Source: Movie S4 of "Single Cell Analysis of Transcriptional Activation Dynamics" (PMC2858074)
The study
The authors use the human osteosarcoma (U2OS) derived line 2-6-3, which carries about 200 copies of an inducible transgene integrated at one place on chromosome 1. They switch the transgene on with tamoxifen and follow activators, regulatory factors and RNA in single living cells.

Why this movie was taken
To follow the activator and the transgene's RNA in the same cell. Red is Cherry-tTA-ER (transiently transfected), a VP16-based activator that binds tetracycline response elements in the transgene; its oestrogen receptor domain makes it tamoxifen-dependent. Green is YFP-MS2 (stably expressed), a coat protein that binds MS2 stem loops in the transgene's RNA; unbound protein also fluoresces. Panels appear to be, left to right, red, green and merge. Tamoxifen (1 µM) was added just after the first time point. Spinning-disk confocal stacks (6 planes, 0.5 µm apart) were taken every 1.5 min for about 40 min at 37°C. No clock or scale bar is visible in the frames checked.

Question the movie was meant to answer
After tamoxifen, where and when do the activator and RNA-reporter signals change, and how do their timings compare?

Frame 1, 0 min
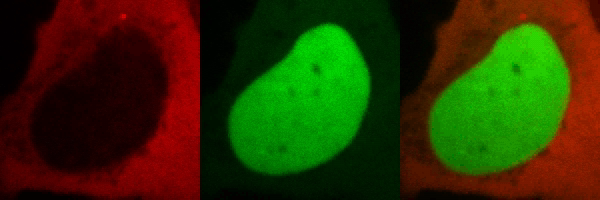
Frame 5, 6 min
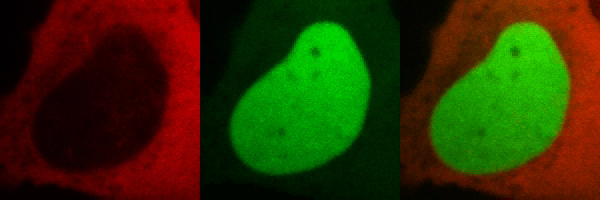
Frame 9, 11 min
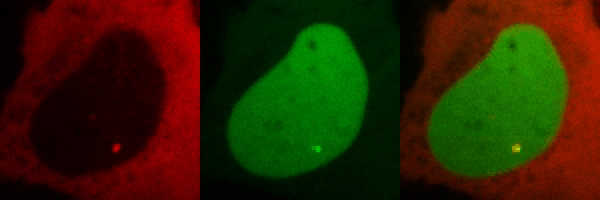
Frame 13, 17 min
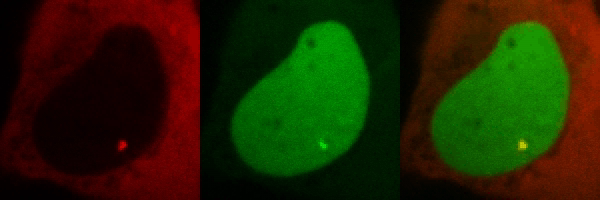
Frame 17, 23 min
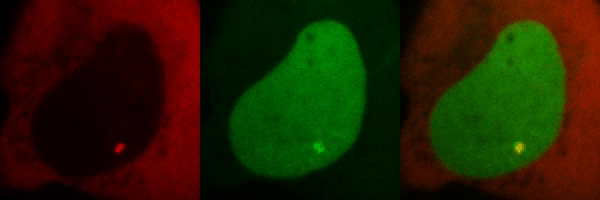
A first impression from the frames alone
YFP-MS2-excluding bodies drift together through the nucleus while its outline and the array stay in place. Seen by eye: the darkest body starts well inside the narrow lobe and ends almost touching the nuclear edge, a shift of roughly a fifth of the nuclear length. It moves fastest in the first 10 min and slowly afterwards. The fainter body below it and the one in the broad lobe shift in the same direction by a similar amount, keeping their spacing. The nuclear outline barely changes, and from 7 min the array stays almost still while the bodies keep moving. This corrects my earlier note that the bodies keep their places: they keep their arrangement, not their position. Inference: the nucleus may roll about a tilted axis, the interior chromatin may shift past a peripherally held array, or the stack may be sinking through tilted structures. If the nucleus rolls, local thickness changes could also explain part of the YFP-MS2 zone around the array. A dull alternative is a fixed optical shadow that seems to move because the crop follows the cell. The faintest body fades as it nears the edge, which fits either a shadow leaving the nucleus or a body leaving focus.

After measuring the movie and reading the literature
Drifting dark nuclear spots are fixed optical shadows
Dark dots that seem to glide through the cell nucleus are blemishes, probably dust, fixed in the microscope's imaging path; the cell apparently drifted beneath them while the movie was cropped to follow it.

The first reader saw dark dots gliding together through the nucleus of a cell whose outline and transgene array hardly moved, and suggested a rolling nucleus or chromatin sliding past a held array. A fixed optical shadow was offered as the dull alternative. The motion is real in the movie file, and the dull alternative fits best. The direct test, stationarity in uncropped camera frames, cannot be run because only cropped movies exist.

Relative to the nuclear centre the darkest dot moves about 35 px in 40 min, roughly 21 px of it in the first 9 min, while the array stays nearly still. Three tests then separate biology from optics.

First, rigidity. Over 29 of 29 frames the distance from the darkest dot to the one in the broad lobe is 87.0 px with a scatter of 0.6 px, and its direction changes by 0.4 degrees. The nuclear long axis meanwhile turns by about 8 degrees.

Second, extent. Aligning all frames on the darkest dot reveals dots in the cytoplasm, in both the YFP and Cherry channels. The clearest loses about 25% of the light in each channel and keeps its offset from the nuclear dot to about 1 px while moving about 25 px across the crop. The darkest nuclear dot removes 30% of YFP and 27% of Cherry signal. The three fainter nuclear dots are too weak in Cherry to count in this movie.

Third, repetition. Movie S2, a different cell with another YFP protein, contains the same pattern in 6 of 8 frames tested (8 of 8 in Movie S4). There the broad-lobe dot and both cytoplasmic dots are dark in both colours beyond chance, and the pattern again shifts across the nucleus. Three results do not help: one faint dot sits about 3 px from its expected place in Movie S2, later Movie S2 frames lose the match, and S3, S5 and S6 show no clear match (2, 2 and 0 of 8 frames; S5 undecided).

So 1 of 5 other movies repeats the pattern, and the artefact claim covers Movies S4 and S2 only. That the marks are dust, and that the stage or sample drifted while the crop followed the cell, is inferred. The paper used one EMCCD camera and a point-visiting stage, and no flat-field step was seen in the Methods passage. Figure 6A shows the dots without comment.

The finding is an artefact. The dots give no support for nuclear rolling, so rolling should not be invoked from them to explain the YFP-MS2 zone around the array. The paper's timing of array signals was not retested.

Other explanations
1. Nuclear rolling about a tilted axis, under 1%. For: coherent shift with a steady outline. Against: matching spots in cytoplasm in both channels, no rotation with the outline, same geometry in another cell.
2. Interior chromatin sliding past a held array, under 1%. For: the array is nearly still while the spots move. Against: the same evidence.
3. Focus drift through tilted bodies, under 1%. For: it could shift spots sideways, and the six-plane stacks are not available to test it. Against: it would need parallel structures spanning nucleus and cytoplasm in both channels and again in Movie S2.
4. Mixed case, about 1-2%: d1, d4, e1 and e2 are optical but one of the fainter spots (d2 or d3) is a real body. For: weak red signal, and d2's 3-px mismatch in Movie S2. Against: d2 keeps its offset from d1 in Movie S4.

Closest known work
PMC2858074 (source, opened): same movie; spots visible in Fig. 6A, not discussed. Differs: it makes no statement about them.
PMC5472168 (BaSiC, opened passages): multiplicative flat-field model, and dust named as a common bioimage artefact. Same: the general kind of artefact. Differs: no crop-following illusion of motion in the passages read. What is left as new is only that these particular spots in Movies S4 and S2 are such shadows.
PMC2903487 (abstract only): real interphase chromosome dynamics; not a match. Other searches found nothing closer.

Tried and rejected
Whole-image high-pass cross-correlation was dominated by nuclear structure, peaked near zero shift and did not isolate the pattern, especially in red. Whole green and red spot-aligned maps correlated at only r = 0.07. A single-channel constellation search was borderline: Movie S2 green frame 1 scored 6.6 against a null 95th percentile of 6.4, and even Movie S4 fell below its green threshold in two of three frames. Viewing flattened frames and joint two-channel searches resolved it; the latter recover the pattern in 8 of 8 Movie S4 frames. The constellation was defined on Movie S4, so only Movie S2 is an independent test. With 60 random patterns per frame the smallest reachable p is 0.02. Late d3 positions, e3 and late d1 positions in Movie S2 (after about frame 13, at the nuclear edge) were discarded. A check failed with a script error; its nuclear mask-registration part was not rerun.

